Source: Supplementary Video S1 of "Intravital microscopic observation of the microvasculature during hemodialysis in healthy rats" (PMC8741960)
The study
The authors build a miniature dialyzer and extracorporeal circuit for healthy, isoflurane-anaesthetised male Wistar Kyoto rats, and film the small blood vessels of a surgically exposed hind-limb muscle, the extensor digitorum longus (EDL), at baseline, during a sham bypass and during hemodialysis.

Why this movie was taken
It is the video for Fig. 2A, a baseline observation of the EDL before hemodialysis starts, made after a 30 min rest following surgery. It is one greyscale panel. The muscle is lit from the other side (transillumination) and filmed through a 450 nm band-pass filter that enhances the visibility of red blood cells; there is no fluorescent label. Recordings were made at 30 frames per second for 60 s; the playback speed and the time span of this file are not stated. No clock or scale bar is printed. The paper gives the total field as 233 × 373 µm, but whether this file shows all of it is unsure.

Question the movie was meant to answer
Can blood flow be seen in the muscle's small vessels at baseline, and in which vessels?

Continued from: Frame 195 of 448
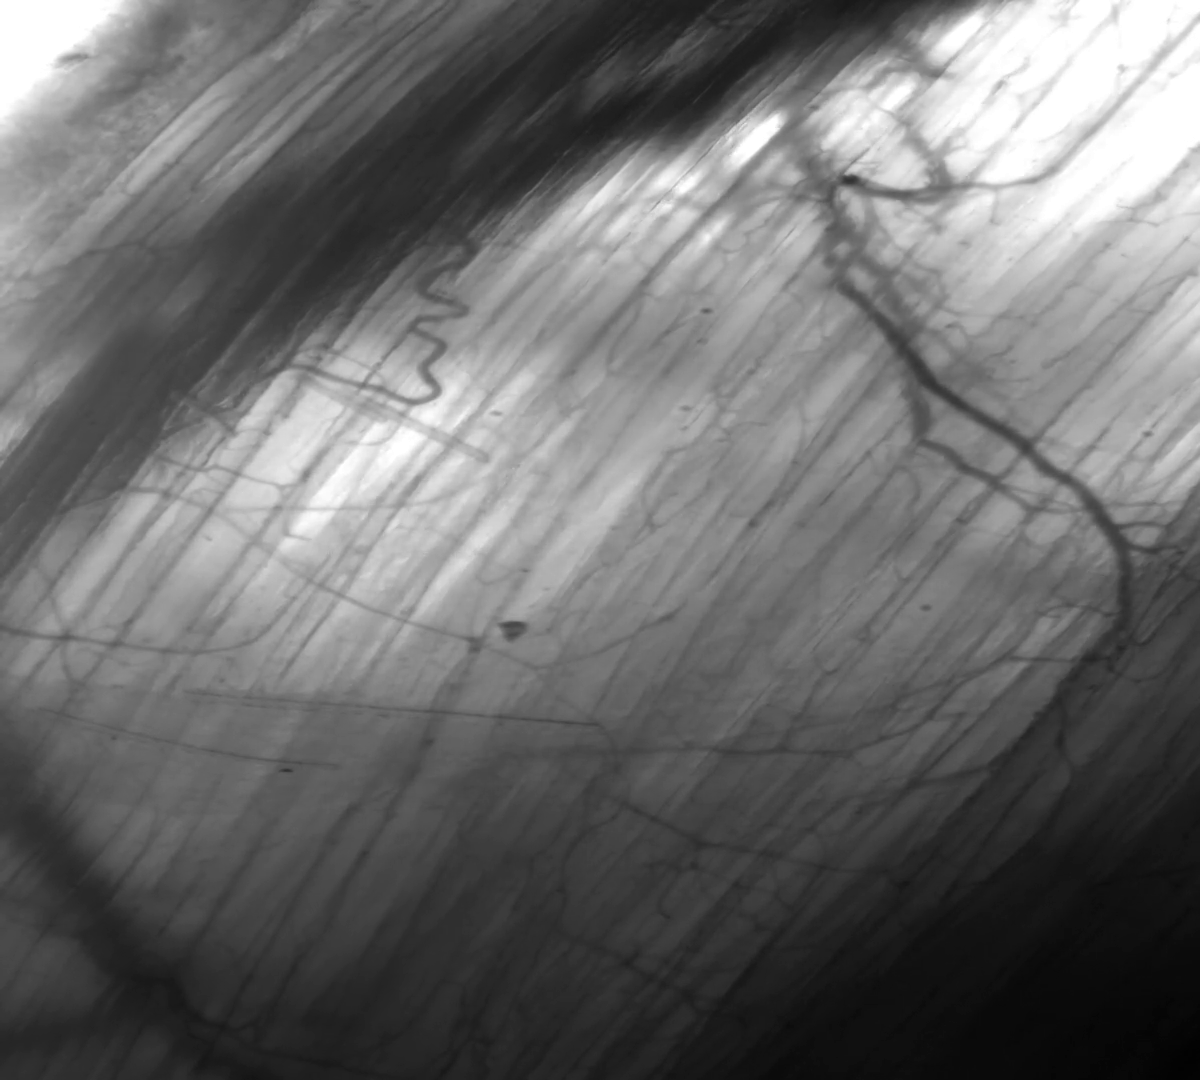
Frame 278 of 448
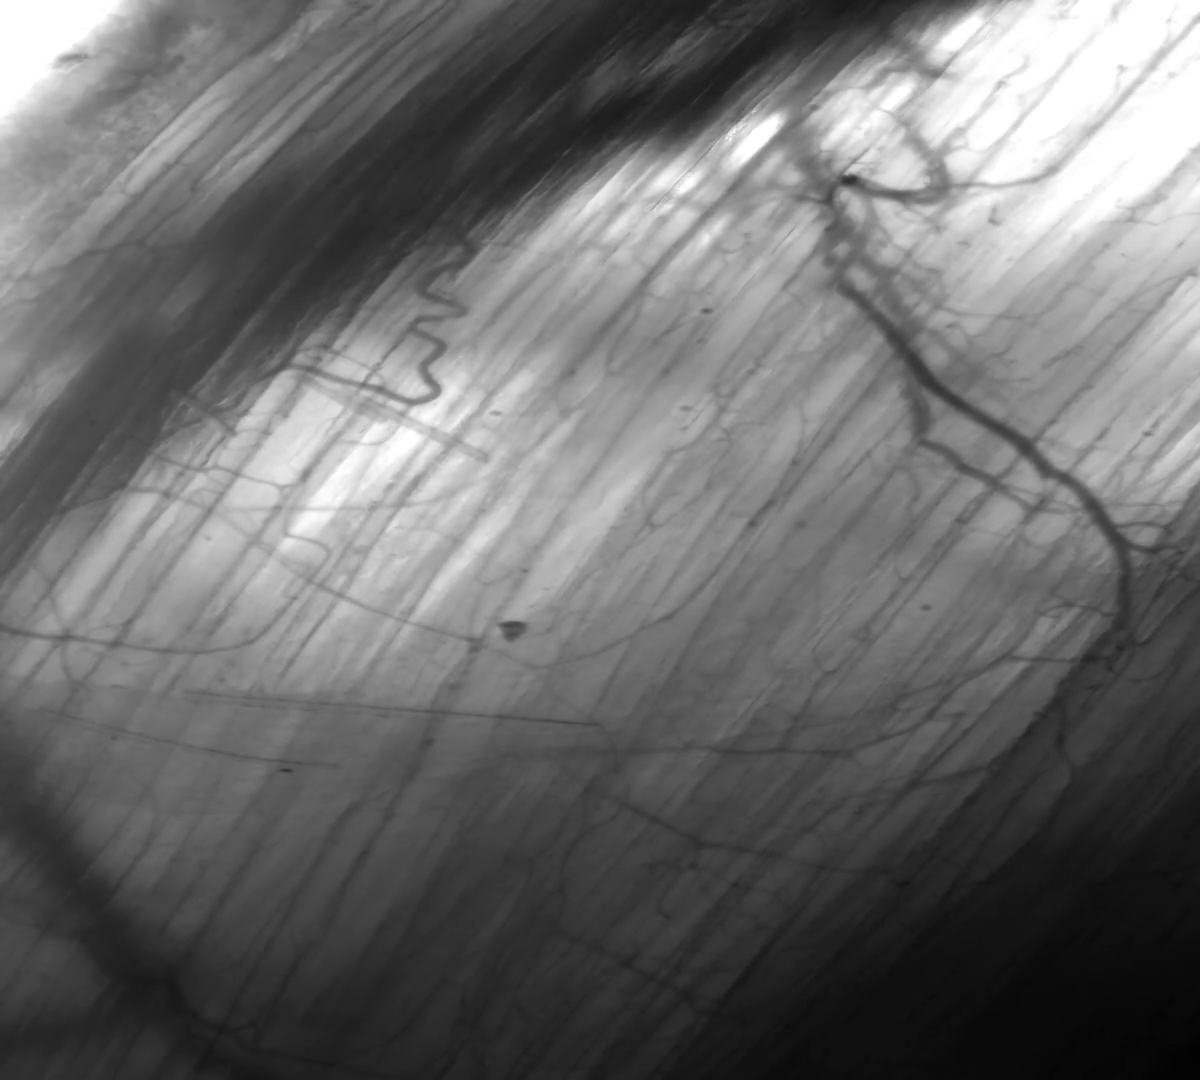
Brief plasma gaps keep crossing the muscle's fine vessels. Near frames 263–280 two pale stretches travel one after the other along a capillary between the broad dark band and the trunk, toward the band, and gaps reach the trunk and its companion in the same interval. The outer limb of the side branch looks thin and pale at frame 278 because another such gap has just entered it; similar gaps passed there near frames 243 and 258, each lasting only a few frames. Its blood flows inward to the junction with the arching vessel and on to the dark point, so this is a merging stream rather than a fork dividing red cells.

Most capillaries between the folded vessel and the trunk carry blood toward the trunk's upper end, while the capillary beside the folded vessel runs the other way. Opposed streams between neighbouring fibres are possible when capillaries drain to different venules, and may help even out oxygen delivery. Vessel calibre holds, with no leaked blood.

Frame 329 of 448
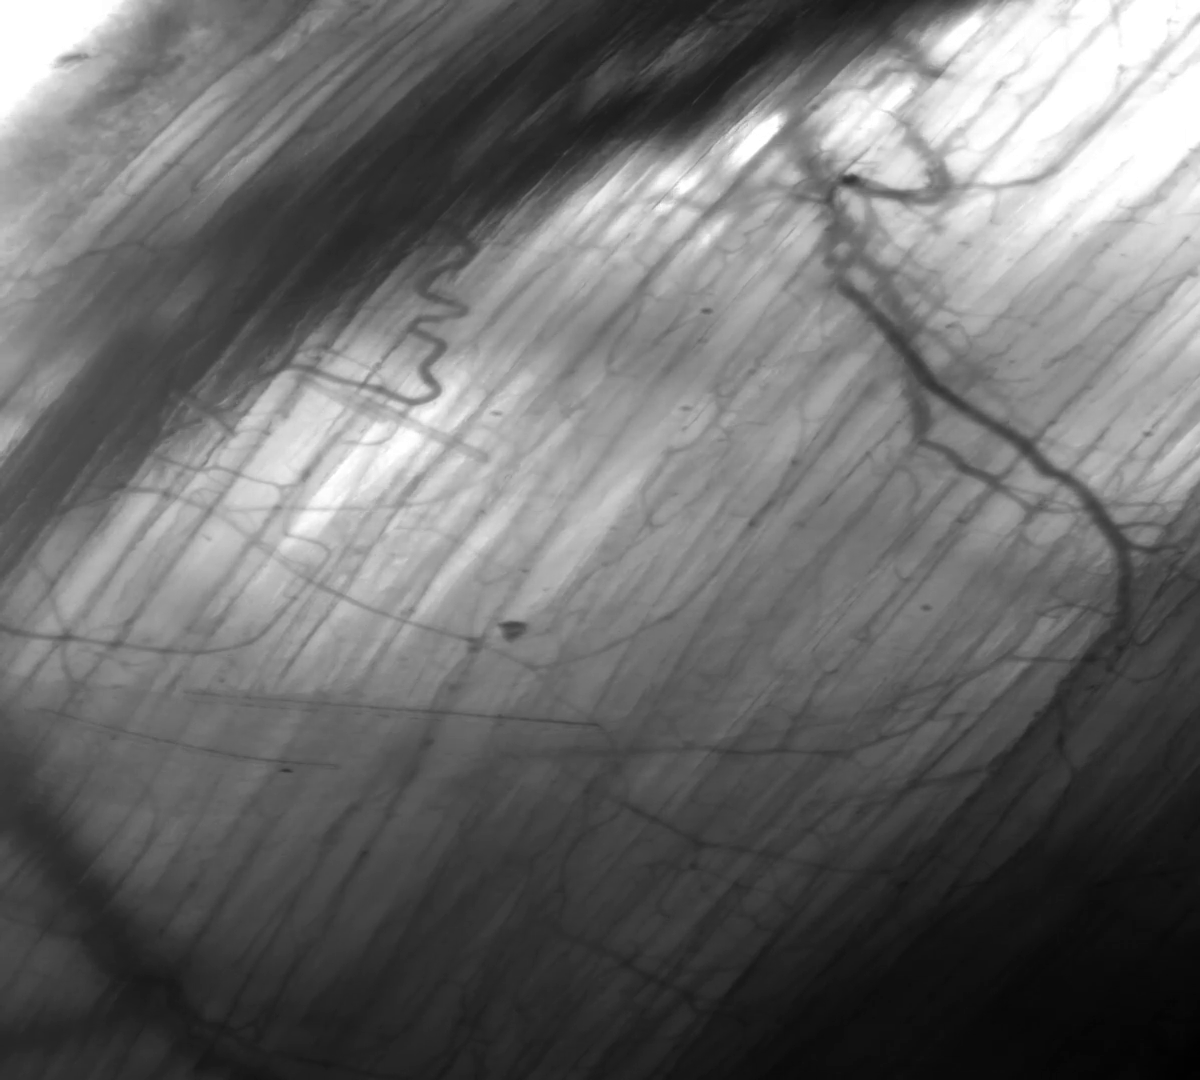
The side branch refills and empties quickly rather than holding an uneven split. The gap seen at frame 278 has gone by frame 283 as red cells fill in behind it, and another passes at about frames 326–328, so the branch is filled again at 329. Red cells arrive in packets separated by plasma.

In the companion, a pale body creeps toward the trunk's upper end from about frame 283 to 328 at roughly one pixel per frame, far slower than the blood around it. This is probably a white cell rolling along the wall, and it supports reading the companion as a venule.

Red cells keep advancing in the capillary beside the folded vessel at nearly the same speed as in the first frames, so baseline flow is steady although its cell content varies. Isolated dark specks stay in place; at least some do not shift with the muscle when it moves with each breath, so these probably lie on the optics or cover. No vessel visibly changes tone.

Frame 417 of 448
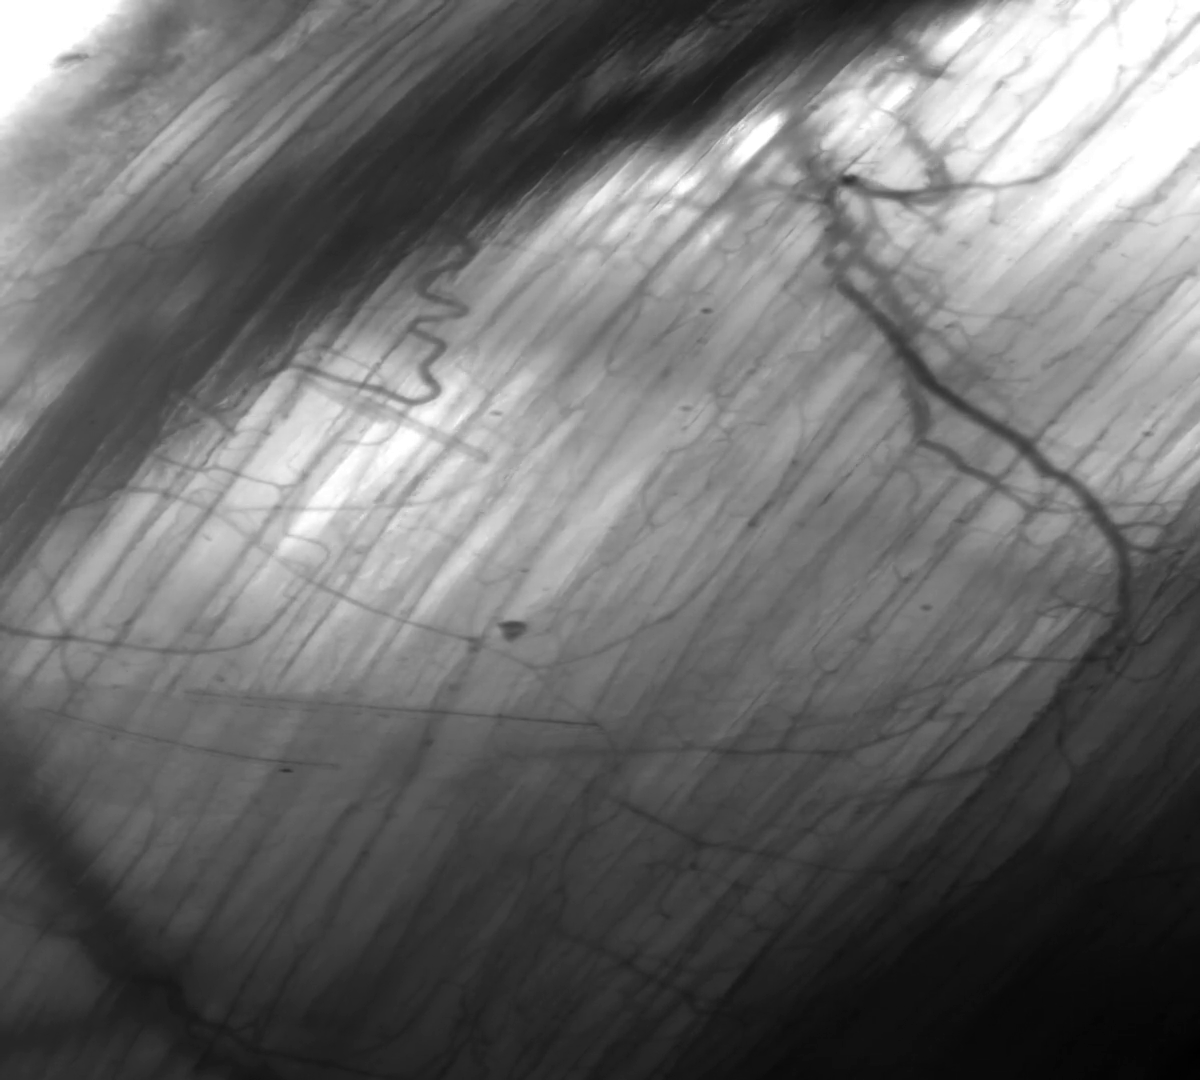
A plasma-rich gap sweeps through the side branch just before this frame. It enters the outer limb at about frame 410, reaches the dark point by 415 and is followed by densely packed red cells, which explains why the branch is now dark and continuous. A small capillary that joins beside the arching vessel delivers its own gap at frames 410–412. Two inflows meet here, so the changes come from cells arriving, with no sign of red cells being switched between outlets. The arch itself is no paler than usual; it pales a little with every breath.

In the capillary beside the folded vessel, a compact, very dark cluster travels along from about frame 395, with a pale stretch ahead of it. In capillaries red cells can pile up behind a slower, stiffer white cell, and this may be such a train, though no white cell is resolved.

The trunk, its companion and the folded vessel hold their calibre, and the stationary specks stay put.

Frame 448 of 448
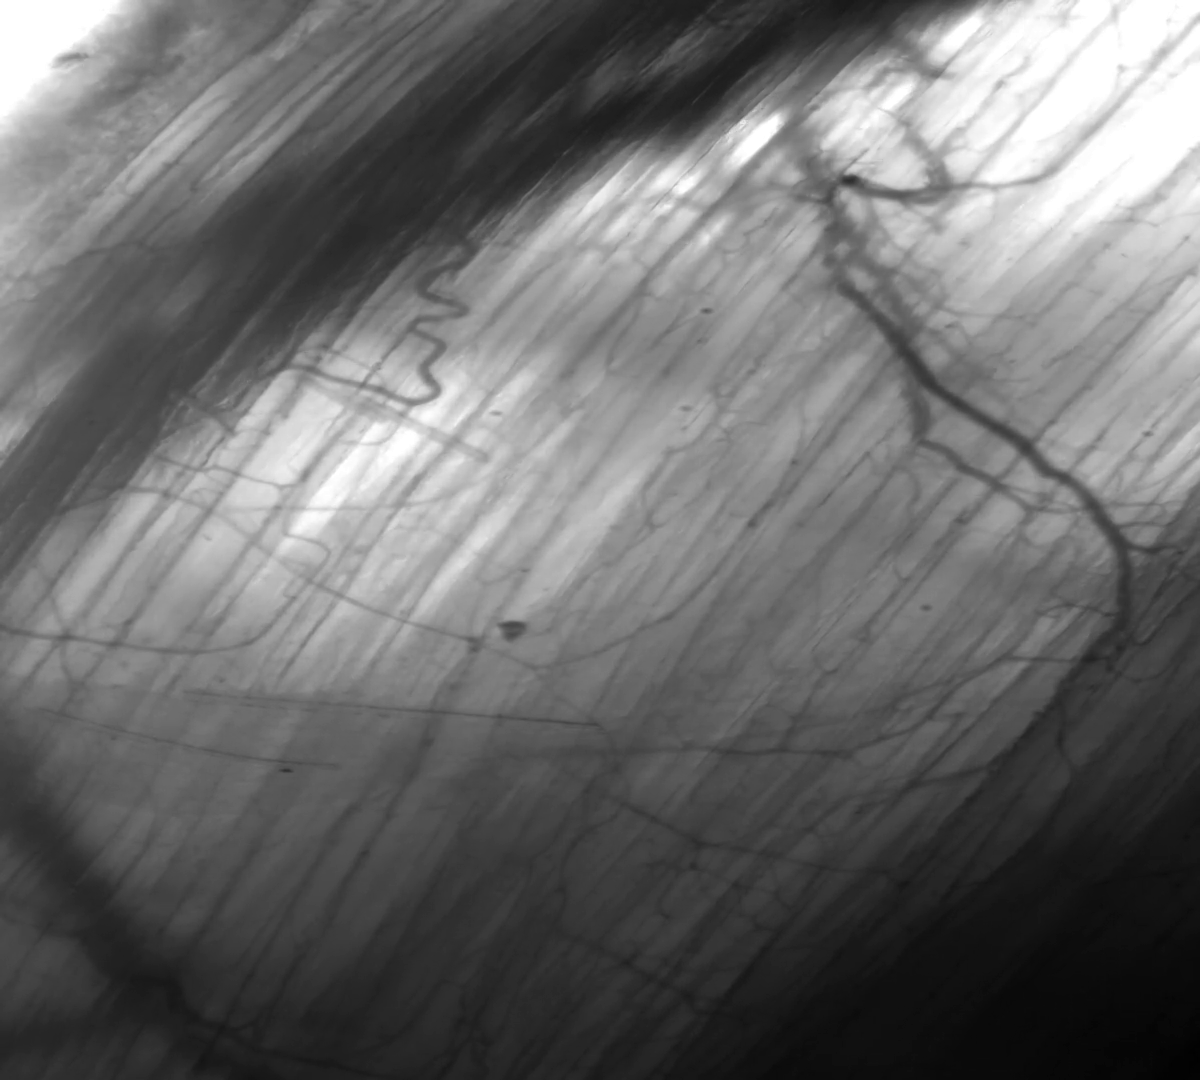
The muscle ends the recording steadily perfused. Around frames 418–426 a paler stretch of blood passes up the trunk just as plasma gaps enter it from finer vessels, and the side branch carries one more gap to the dark point near frame 428 before filling again. At frame 448 that branch is well filled and the arching vessel, if anything, slightly pale, so the junction shows no lasting change. In the capillary beside the folded vessel the dark cluster moves on out of its straight part, and single red cells follow at much the same speed as before.

The trunk, its companion and the folded vessel keep their calibre, and no blood has leaked around them. Flow and direction are visible in capillaries, in the vessels that collect from them and, more faintly, in the trunk. The trunk and its companion behave as venules. No arteriole can be identified with confidence, the folded vessel's identity is open, and absolute speed needs a calibrated scale.

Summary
The rat's EDL is perfused throughout the recording. Hemoglobin's absorption makes red cells dark, so plasma gaps travelling between them show where blood goes. Capillaries along the fibres carry red cells from frame 1 onward and empty into larger vessels. The trunk receives fine vessels on both sides and carries their blood toward its upper end; its slimmer companion also receives capillaries and runs the same way. Both behave as collecting venules. The side branch drains inward to the dark point, probably a vessel turning into the depth of the muscle.

The trunk, companion and folded vessel keep their calibre from frame 1 to 448, with no sustained change in tone or visible leakage. What varies is red-cell content: gaps pass and vessels refill within a few frames. The paling of the side branch at 278 and near 328 was such a passage, and the small loops showed no lasting loss.

The heartbeat and breathing are also visible as faint rhythms, about 5 and 38 frames long. With playback speed unstated, I give frames, not seconds.

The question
Yes, blood flow can be seen at baseline. It is clearest in fibre-aligned capillaries, in the fine vessels feeding the trunk and companion, in the side branch and in the folded vessel. In the trunk it is fainter, because dense red cells hide movement, but pale stretches travel toward its upper end, for example at frames 103–111 and 418–426. In the companion the stream itself is less distinct; its direction comes mainly from occasional pale streaks and slow pale bodies.

Flow in the sharpest capillary, beside the folded vessel, is continuous and nearly steady at 6–8 pixels per frame. Continuous red-cell flow in most capillaries is usual in resting rat EDL [PMC7064932]. No arteriole is identified with confidence, the folded vessel and the arching vessel remain uncertain, and speeds lack a scale.

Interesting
1. Neighbouring capillaries run in opposite directions. Most of those between the folded vessel and the trunk flow toward the trunk's upper end, while the one beside the folded vessel flows away from it into another channel, where a cross-vessel joins. They probably drain to different venules. I am confident of the directions, less of the drainage map; tracing the vessels in depth with labelled plasma would test it.

2. Pale bodies creep along the trunk, companion and folded vessel at less than a tenth of the speed of the blood. They are probably white cells rolling on the wall, which is seen even in control rat muscle venules [PMC1392236]. I am moderately sure; a leukocyte label would settle it, and would matter if dialysis raises their number.

3. The muscle shifts slightly about every 38 frames and flickers about every 5, most strongly at the tissue edge beyond the broad dark band. At 30 frames per second these would be about 47 and 360 per minute, close to the breathing [PMC11979124] and heart rates [PMC4363998] reported for rats under isoflurane, so the file probably plays near real time. Breathing also makes the arching vessel pale each time, which explains part of the apparent switching beside the dark point. Recording respiration and ECG alongside would test this.

